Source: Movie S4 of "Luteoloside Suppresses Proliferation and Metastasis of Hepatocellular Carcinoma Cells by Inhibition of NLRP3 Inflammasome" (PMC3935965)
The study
The authors test what luteoloside, a plant flavonoid, does to human liver cancer cell lines, in culture and in mice. They examine proliferation, migration, invasion, cell death, reactive oxygen species and the NLRP3 inflammasome.

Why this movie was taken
It is the luteoloside-treated Huh-7 (human hepatoma) part of a scratch-wound assay, in which a cell-free gap is made in a cell layer and cells are filmed at its edges. Movie S3 is the untreated Huh-7 control. The luteoloside dose for this assay is not stated. It is a single greyscale panel that looks like transmitted light; no fluorescent marker is mentioned. In the first frame the gap runs across the field, with cell layers above and below. It was imaged on a CellVoyager CV1000 scanner with a 10x objective, one image every 0.5 h for 48 h (96 frames). No clock or scale bar is visible in the frames supplied.

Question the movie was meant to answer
How do the cells at the two edges of the scratch behave over 48 h in luteoloside, and how does the width of the gap compare with the untreated control?

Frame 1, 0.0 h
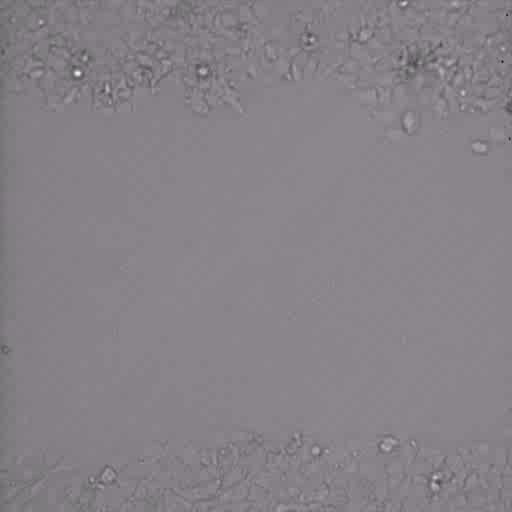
Two sheets of Huh-7 hepatoma cells face each other across bare substrate, and nothing yet shows that either has begun to close the gap. Huh-7 cells are epithelial in origin and grow as adherent sheets. In wounded epithelia generally, losing neighbours on one side lets edge cells extend Rac- and Arp2/3-driven lamellipodia, build new integrin adhesions and pull followers along through cell-cell junctions, while division adds cells behind. Closure over 48 h would therefore combine migration and proliferation, and luteoloside could slow it through either one, or through cell death. Only comparison with the untreated movie can assign an effect to the drug.

At this moment the gap takes up roughly two-thirds of the field's height and is almost free of cells. The upper margin is ragged, with small groups of cells projecting and a dense clump just behind, probably cells piled up by the scratch. Two compact, refractile cells lie just beyond it, perhaps dislodged and loosely attached. The lower sheet looks flatter, with some elongated cells. Contrast is too low to judge lamellipodia. The few bright, rounded cells within both sheets could be mitotic, dying or poorly attached; their later behaviour should help tell which.

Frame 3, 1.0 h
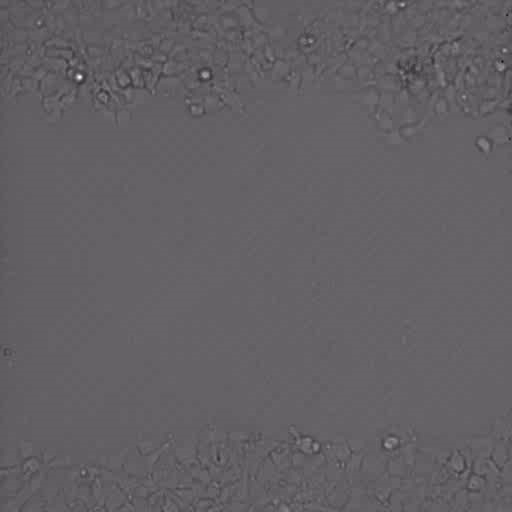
Cells at the wound margin are changing their attachment to the substrate, but neither sheet has clearly advanced. Of the two refractile cells ahead of the upper sheet, the one nearer it was still rounded at 0.5 h and has now lost its brightness, lying flat and elongated against the edge cells. It has probably respread, building new integrin adhesions while actin pushes its membrane outward, so it was not simply loose debris. The farther cell stays refractile but has become more pointed, perhaps as it begins to attach.

Another cell at the upper margin rounded up by 0.5 h and is already flatter. Brief retraction or the end of a division could explain this, but no daughter pair is resolved. In the lower sheet, two bright cells also lost their rounded form within half an hour, which argues against those two being dead, while other bright cells persist. Thin processes now show at both margins, though sharper contrast in this frame may be revealing existing ones.

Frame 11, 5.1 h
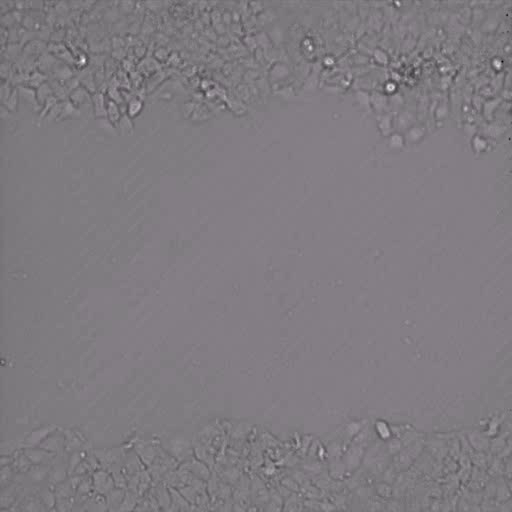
Both sheets have begun to move into the wound, slowly and unevenly. The margins have gained most toward the left of each sheet, less than a cell length or two, and the gap has narrowed by only several percent. Cells behind remain packed against the advancing ones, so this is probably collective crawling with junctions intact, though spreading of edge cells could contribute.

Individual cells show how unsteady this protrusion is. At the tip of the upper projection, two edge cells stayed spread, with drawn-out processes, until about 3.5 h, then became compact and brighter, so the respread cell did not become a leader. The farther refractile cell has hardly moved and still has not flattened. In the lower sheet, a rounded edge cell elongated, then shortened while shifting slightly into the gap.

Beside the dense upper clump, two rounded cells appeared together at 1.5 h, possibly daughters. One small bright sphere has remained there since 2.0 h, long for ordinary mitosis, so arrest, death or poor attachment are possible. None of this can yet be attributed to luteoloside.

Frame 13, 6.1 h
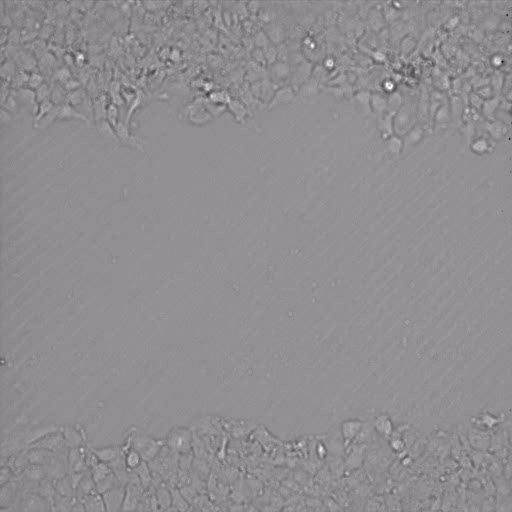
Edge cells are exploring the wound through individual protrusions, while the sheets as a whole barely advance. The clearest push is at the left of the upper margin, where cells at the tip of a small projection reach about one cell length further into the gap. They end in a faint, thin fringe, probably an actin-driven lamellipodium, although sharper contrast in this frame may exaggerate its extent. Beside them, a plump edge cell became a narrow spindle by 5.6 h and stayed drawn out, as expected if it spread along its neighbours or was pulled by them.

In the lower sheet, the compact edge cell tapered and then flattened. A rounded body appeared beside it at 5.6 h, and two small rounded bodies lie behind it at 6.1 h; division or rounding of neighbours could explain this. Farther left along the same margin, a broad, still flat edge cell now holds a narrow bright bar across its centre. This looks like a metaphase plate, chromosomes aligned before division, though without a DNA marker only two daughters would confirm it.

The farther refractile cell ahead of the upper sheet remains unspread, and the bright sphere by the clump persists, making ordinary mitosis less likely.

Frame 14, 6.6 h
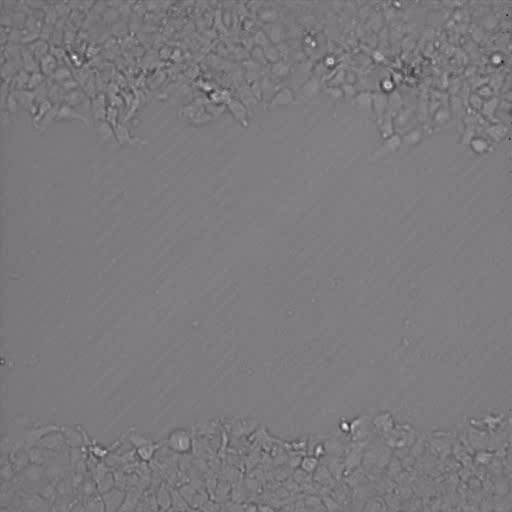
Shape changes at the wound margin are still outpacing migration: over this half hour the gap keeps its width while several lower-sheet cells round up or respread. The edge cell that had tapered and flattened by 6.1 h stays broad, but the flat cell just left of it now appears as a small, bright, compact body with a short extension beside it. It has probably retracted through actomyosin contraction and loss of adhesion, though blebbing or early death would look similar. Nearby, the two small rounded bodies are no longer distinct, so they may have reflattened or detached.

Farther left, the broad edge cell with the central bright bar has drawn into a smooth, well-outlined disc and keeps the bar across its middle. Rounding around an aligned plate is what a cell in metaphase does, so this is probably mitosis; two daughters would confirm it. Its neighbour, a rounded cell at 6.1 h, seems to have become angular with processes, consistent with respreading.

In the upper sheet, the left projection holds its ground without further gain. The compact cells at the right margin remain unspread, and the bright spheres persist.

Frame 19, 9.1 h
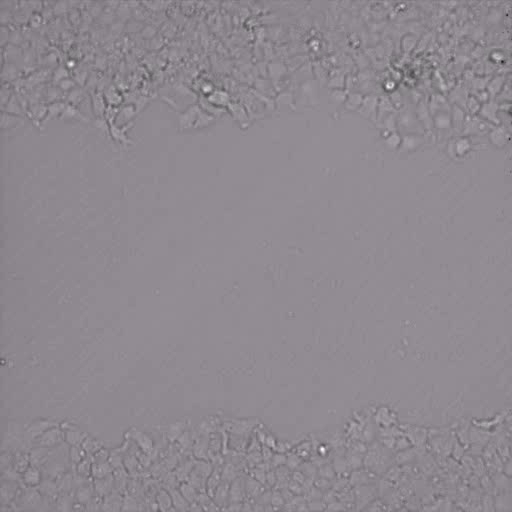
A lower-sheet edge cell has divided, while other margin cells keep cycling between rounding and respreading over these 2.5 h, and little of it adds up to net migration. The disc-shaped cell with the central bar stayed round until 7.1 h. By 7.6 h two separate bright bodies lay in its place, one reaching toward the gap, and both flattened into the sheet by 8.1 h. A plate-like bar, then a pair, then respreading within about two hours is the sequence of metaphase, cytokinesis and renewed adhesion, so cells can complete mitosis in this treated culture.

The bright, compact edge cell lost its brightness by 7.1 h, drew briefly into a crescent at 7.6 h and then became textured, making the early death suggested earlier unlikely. Another lower edge cell turned bright and compact at 8.1-8.6 h and flattened by 9.1 h. These contractions were evidently reversible. The gap is nearly as wide as before, and the left upper projection has not advanced.

At the right of the upper margin, a compact cell turned angular, shifted along its neighbours rather than into the gap, and now has a thin surrounding fringe, either lamella or thin edges left as the cell draws in. The bright sphere beside the dense clump persists after about seven hours, which favours arrest, death or poor attachment over ordinary mitosis.

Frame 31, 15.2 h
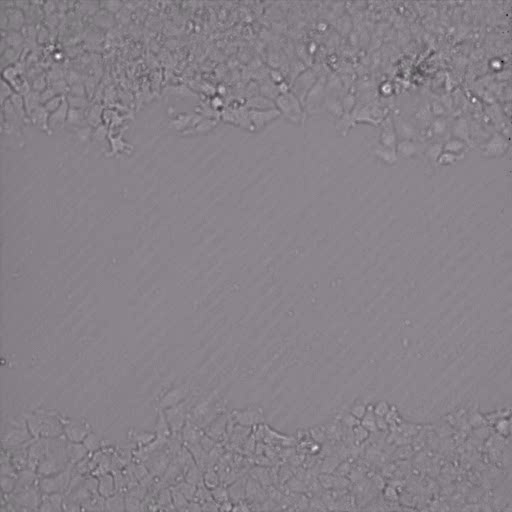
A second wound-edge cell has now clearly divided, this time in the upper sheet, so mitosis and cytokinesis continue at both margins of this treated culture. The angular cell at the right of the upper margin rounded into a bright sphere by 10.1 h, as cortical tension rose and adhesions loosened. By 10.6 h it was two adjoining daughters, which flattened by about 12 h and are still side by side. One lies toward the gap, so division itself pushed the margin out slightly, but neither daughter has migrated away. The fringe seen at 9.1 h may therefore have been part of pre-mitotic retraction rather than new lamella. In the lower sheet, an edge cell left of centre also rounded at 10.1-10.6 h and reflattened by 11.1 h, without a resolved pair.

Migration remains local. Left of centre, lower-sheet cells extend a flat, faint tongue one to two cell lengths into the gap, and an upper edge cell near the dense clump has spread a concave margin, suggesting tension between adhesions. Elsewhere the gap has narrowed little. The sphere by the clump has persisted for over twelve hours, so ordinary mitosis is very unlikely.

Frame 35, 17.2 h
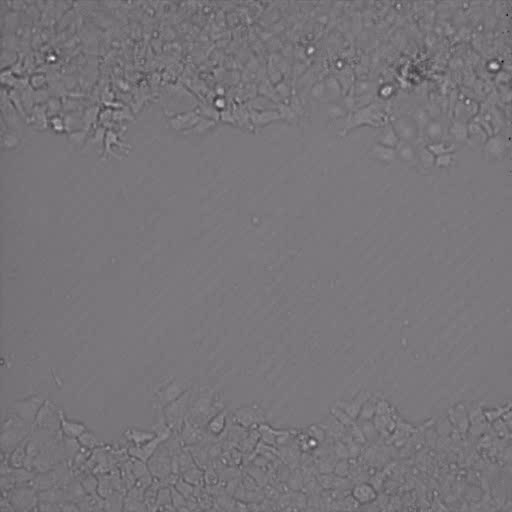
The lower sheet is now supplying most of the movement, with edge cells flattening outward while the upper margin mostly holds. At its left end, lower-sheet cells have gained up to about a cell length, and one draws out a pointed, concave-sided shape, as expected of a cell pulling between a few strong adhesions. A thin streak has lain just ahead of them since 15.7 h. It may be a fine process, but no link to a cell is resolved. Farther right, a cluster of compact cells has spread into a flatter, slightly advanced group. The gap narrows by only a few percent.

In the upper sheet, the branched tip of the left projection gains no ground, so keeping processes out is not enough to move its cell body. Beside it, an edge cell became blocky by 16.7 h and then compact and bright. Two rounded cells also stand out in the lower sheet. Mitotic entry or retraction could explain all three. The earlier daughters remain together.

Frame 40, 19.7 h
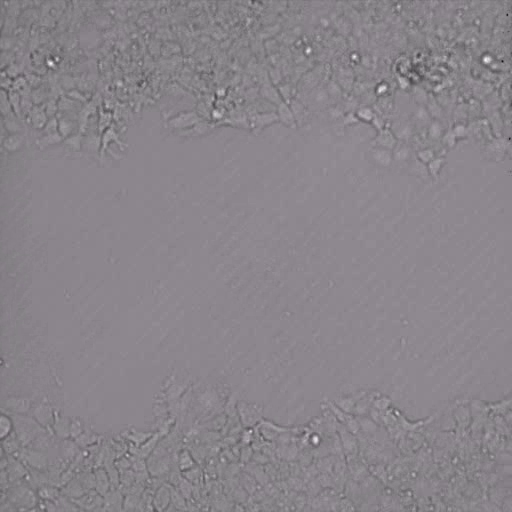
Edge cells are still trading spread and contracted shapes, so local protrusion hardly narrows the gap. In the upper sheet, the concave-edged cell near the dense clump narrowed, and by 19.2 h a compact, bright body stood in its place, drawn out along the margin by 19.7 h. Its adhesions probably gave way under actomyosin tension, so the earlier spreading was not a lasting advance. The outer daughter of the earlier division has shifted slightly outward and now points a tapered process into the gap, while its sister stays in contact behind. Post-mitotic cells can thus protrude here, though this is only a fraction of a cell length. To their right, a cell compacted at 19.2 h and was irregular again half an hour later, too brief to call a division.

In the lower sheet, the two rounded cells seen at 17.2 h are no longer distinct, with no daughters resolved. Another, at the far left, has stayed round since 18.2 h, possibly in mitosis. The tongue keeps its lead but gains little.

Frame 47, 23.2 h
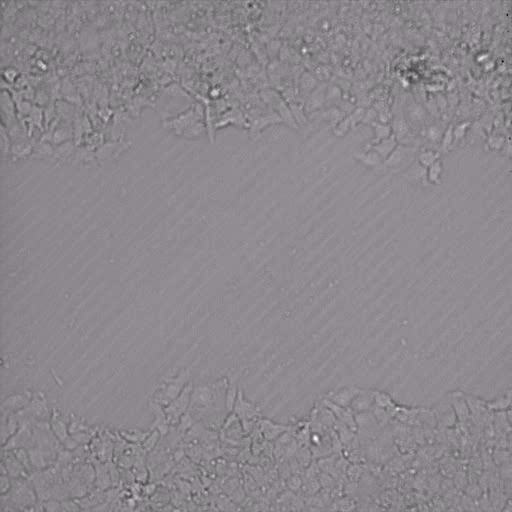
Edge cells are still remodelling faster than they migrate, but small gains have accumulated: nearly halfway through the recording the gap spans about half the field's height, against two-thirds at the start. At the left upper projection, the branched cell lost its separate processes by 21.2 h, and a thin, flat fringe now rims this part of the margin, probably lamella filling in between protrusions. The fringe reaches barely beyond the old tip, while a cell just behind has become compact and granular. To its right, a narrow, stiff-looking cell has formed since about 21.2 h and pokes a short process into the gap, consistent with tension between few adhesions.

Proliferation continues: at the far right of the upper margin, a cell round at 20.7 h looked like a pair by 21.2 h and then flattened, a probable division. The lower far-left cell lost its roundness by about 21 h, also timed like mitosis. Beside the dense clump, the sphere that had stayed rounded for some 18 h elongated by 20.2 h, then lost its brightness and became a flat, granular patch in the same place. It did not simply float away: either it finally spread, or it died and is breaking down. A smaller bright body to its left likewise dims to a granular remnant, which favours death there. The lower tongue has broadened without advancing much.

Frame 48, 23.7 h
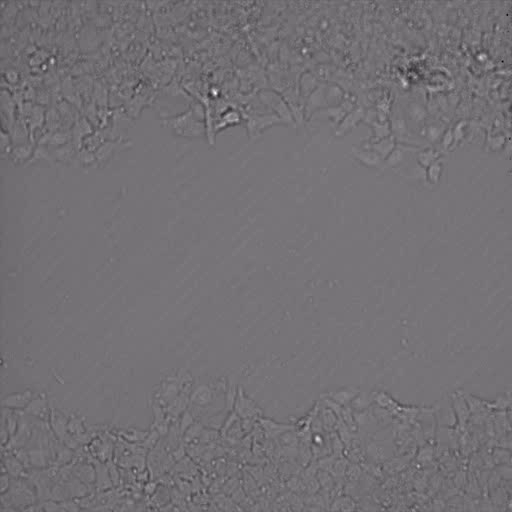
Edge cells change their contractile state over this half hour while neither sheet moves forward, so the gap keeps its width. The clearest change is in the upper sheet, where the elongated cell just right of the narrow, spike-bearing cell has thickened and become more refractile, still drawn out along the margin. It has probably pulled in its thin edges as actomyosin tension outgrew its adhesions, though early mitotic rounding is possible. The spike beside it persists at the same reach, so this protrusion is stable but not pulling its cell forward.

At the left projection the margin holds its position, and the granular cell stays compact. The fringe looks fainter, but lower contrast in this frame prevents calling that retraction. Behind it, one bright elongated body is now two small separate spheres, which could be division, fragmentation of a dying cell, or drifting loose cells. In the lower sheet, the tongue neither gains nor loses ground.

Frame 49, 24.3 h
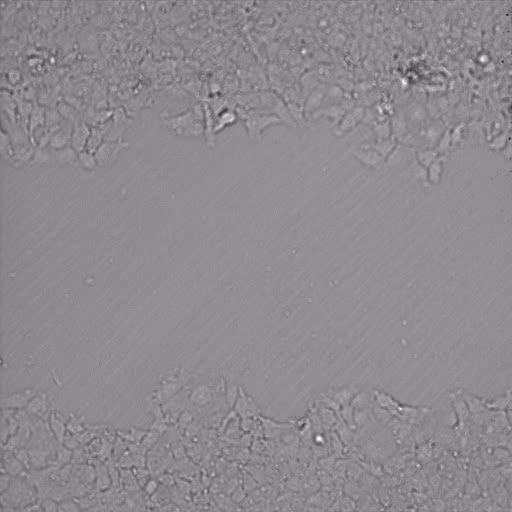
Contraction of single cells continues at the upper margin, while the sheets hold their positions and the gap keeps its width. The refractile cell beside the spike has drawn into a shorter, thicker body with a tail still pointing along the margin, so actomyosin pull still seems to outweigh adhesion. Its tapered outline gives no support yet to mitotic rounding.

A second cell, just behind the edge and below and left of the dense clump, has changed from a narrow, textured strip into a bright, lobed cluster. This looks like contraction with surface blebbing, which could be early apoptosis, but blebbing also accompanies division and respreading. Whether it flattens, yields two cells or breaks up should decide.

The concave-edged cells between these two keep their arcs and anchor points, so their adhesions are holding without advancing. The paired daughters at the right stay in contact, and the lower tongue gains nothing.

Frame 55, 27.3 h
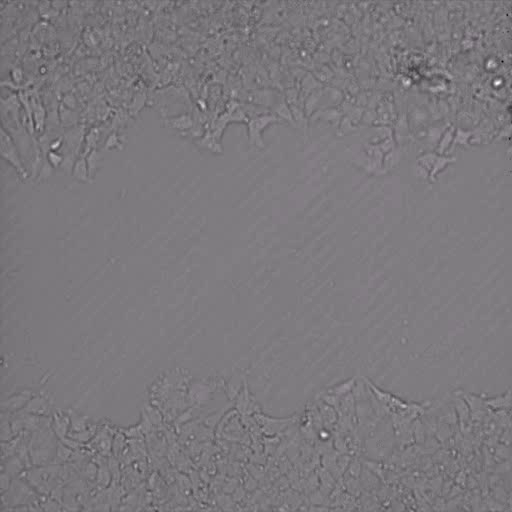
Edge cells at two places in the upper sheet are probably dividing, and its left group advances while the rest of both margins hardly moves. Within the left upper projection, a cell that was round and bright at 26.3–26.8 h is now two adjoining bright bodies, a probable division; flattening side by side would confirm it. Beside it, a neighbour extends a long, narrow process toward the gap, and the front of this group has gained roughly half a cell length since 24.3 h.

The refractile cell beside the spike shrank to a bright round body by 26.3 h, appeared as two adjoining bright bodies at 26.8 h and has now flattened. That sequence fits a quick division, so its earlier contraction may partly have been mitotic rounding, though a lobed, respreading cell is hard to exclude. Spread cells now bridge this spot with a concave arc, probably under tension between adhesions.

The lobed cluster below the dense clump lost its bright form by 24.8 h, leaving a textured strip in place, which argues against the apoptosis suggested earlier and favours brief, reversible contraction. A nearby edge cell compacted at 25.8–26.3 h, then flattened into a broad, faint patch reaching only slightly farther out; division is possible but unresolved. The paired daughters branch but stay put, and the lower tongue gains nothing.

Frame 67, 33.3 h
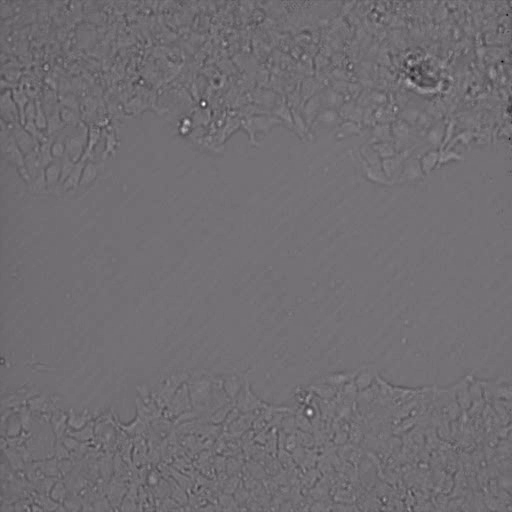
The upper sheet is now advancing more coherently, through spreading lamella and newly divided cells, although the gap narrows only slightly. At its right, the broad, faint patch and the paired daughters were separated by a cleft. Cells filled it by about 29–30 h, and the merged group now ends in a thin, smooth rim, probably a shared lamella held by cell-cell junctions. Its front gained less than a cell length, and little after 31 h. The left projection has gained a similar distance, more steadily, behind a row of cells elongated toward the gap.

In this left group, the bright pair flattened by 28.3 h, supporting division. A neighbour was round by 28.8 h, paired by 30.3 h and flattened an hour later. Near the middle of the upper margin, an angular cell rounded at 32.3 h and is now two adjoining bright bodies, probably cytokinesis, though blebbing is possible. Proliferation clearly continues.

In the lower sheet, the bright sphere and the granular cells beside it shift together toward the gap as a notch partly fills, suggesting collective movement. Farther right, the edge forms a longer concave arc, probably under actomyosin tension. The tongue gains nothing.

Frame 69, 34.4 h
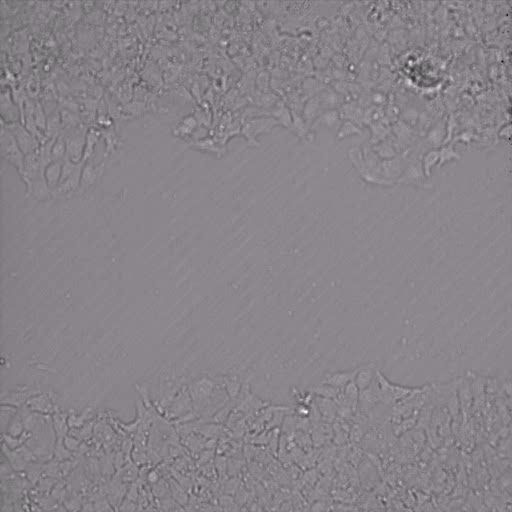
A cell at the upper wound edge has now completed division, and its daughters are already re-attaching. The two bright bodies near the middle of that margin enlarged and became more distinct by 33.9 h. By 34.4 h they have lost most of their refractility and lie flatter against their neighbours, with an irregular rim toward the gap. This supports cytokinesis over the blebbing considered earlier; relaxing cortical tension and renewed integrin adhesion probably drive the respreading. It adds cells but moves the front hardly at all.

The bright sphere just behind this pair is round at 33.9 h and half an hour later is a smaller, dimmer, elongated body in the same place, so it has not detached and may be deforming, though focus and contrast also change in this frame. In the lower sheet, the sphere beside the granular cells has become smaller and uneven while edging closer to them, possibly deforming or fragmenting. The left projection and the right lamella keep their reach, so the gap stays essentially as wide.

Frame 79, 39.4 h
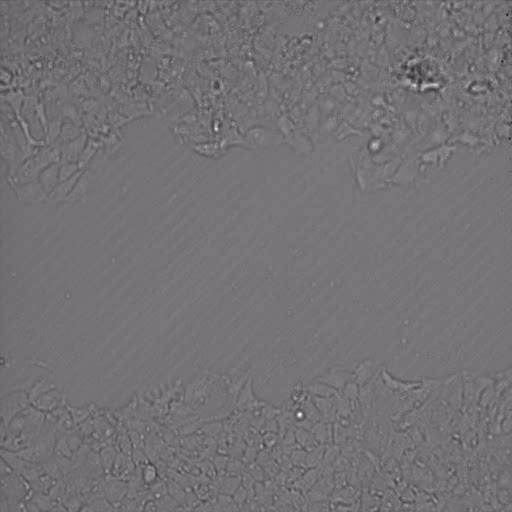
The upper sheet's right-hand lamella has lost its shared smooth edge, so spreading here was reversible and brought no lasting gain. A neighbouring edge cell kept a curved tail pointing into the gap until 37.4 h. At that moment an unspread sphere, absent half an hour earlier, lay over the bare substrate about a cell length ahead of it, so the sphere came from elsewhere and is not the rounded-up edge cell. It reached the tail by 37.9 h, and the tail was gone by 38.4 h; contact may have mattered, or the cell simply retracted then. The sphere then moves on over the sheet, about three cell lengths in all by 39.4 h, without flattening or dividing, which suggests a loose cell drifting or rolling. Meanwhile the rim became angular, its left corner holding while the right part drew back.

In the lower sheet, cells fill part of a notch left of the tongue, and an edge cell at the tongue's right draws into a point, probably under tension between adhesions. The sphere beside the granular cells stays round and intact for these hours, so the fragmentation suggested earlier is not supported. Overall, the gap narrows very little.

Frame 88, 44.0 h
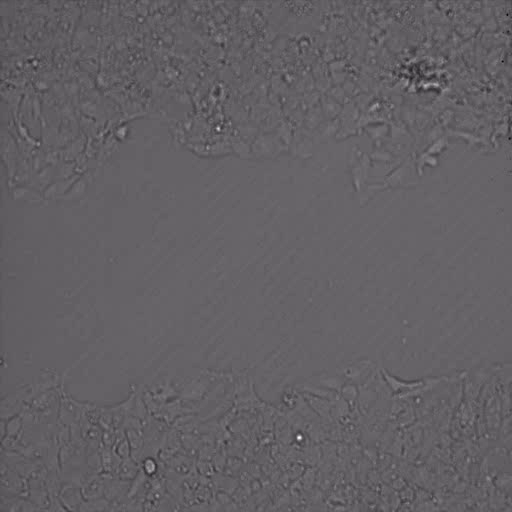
One rounded cell is now travelling along the upper wound edge far faster than either sheet moves, so it is probably a weakly attached passenger. The sphere that arrived from the gap at 37.4 h slides leftward by about a dozen cell lengths in under five hours, following the margin to the concave bay beside the left projection, and ends slightly drawn out there. Drift or rolling over neighbours fits its unspread shape; bleb-driven amoeboid crawling is possible.

The edge cells mostly remodel under tension. At the right, an angular cell pair draws into a brighter, tapered shape pointing into the gap, while the lamella's left corner holds. The far-left lower sheet gains about half a cell length, leaving a smooth concave arc between two anchored cells. A round cell deep in this sheet persists throughout, longer than the divisions seen earlier.

The gap barely narrows over these hours and spans a little over two-fifths of the field's height. The bay itself has hardly moved since about 14 h, although the left group beside it has come forward by some three cell lengths.

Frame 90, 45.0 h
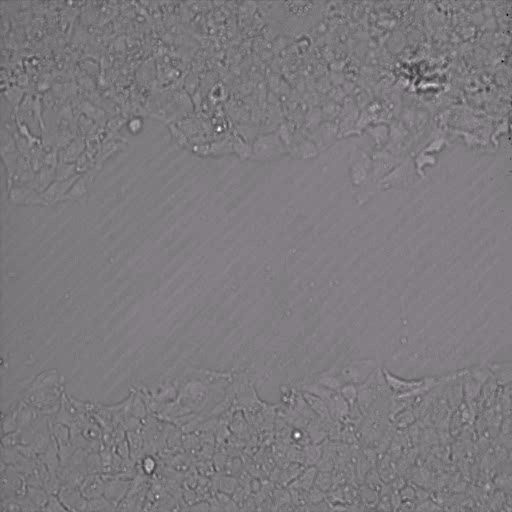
The rounded cell in the concave bay of the upper edge still has not anchored. By 44.5 h it had lost its slightly drawn-out shape, become spherical and shifted about one cell diameter back toward the middle of the bay, opposite to its earlier leftward travel, and it stayed there to 45.0 h. A reversal without visible spreading or a trailing process supports a weakly attached passenger over directed crawling, though brief attachment followed by release would also fit.

At the right-hand lamella, the corner cell widened from a narrow, bright spindle into a flatter, oval shape. It probably respread sideways as tension eased, but it gained no ground. The refractile pair beside it became more lobed and hooked at the same reach, so it is still remodelling under contraction.

The lower sheet keeps its concave arcs and pointed edge cells, and its deep round cell persists without dividing. The gap therefore keeps its width; the sharper outlines at the far-left lower edge mostly reflect changed contrast, not advance.

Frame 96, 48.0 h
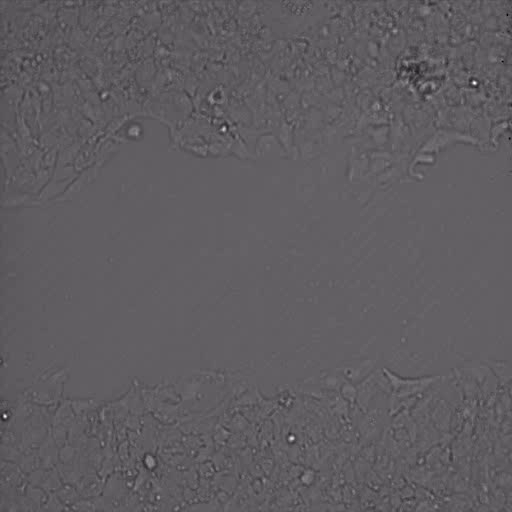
Edge cells are consolidating under tension rather than advancing, and the wound is still open as recording ends, spanning a little over two-fifths of the field. At the right of the upper sheet, the ragged margin beside the hooked pair smooths by about 46.5 h into a thickened concave arc, anchored at that pair and at cells farther right. This probably reflects contractile actin linked across neighbours, though one stretched cell could look similar. The hook itself gains no ground.

In the left bay, the round cell remains unspread and almost stationary, so it may now be weakly tethered. In the lower sheet, the pointed edge cell broadens into a concave-sided triangle at the same reach. A rounded body newly distinct deep in this sheet and a bright sphere beside the dense upper clump could be mitotic, dying or loose.

Across the movie, divisions continued and many contractions reversed. Most single protrusions were not kept, yet slow gains by both sheets, largest in the upper left group, removed about a third of the starting gap, nearly all of it before 34 h. Whether luteoloside caused this requires the untreated movie.

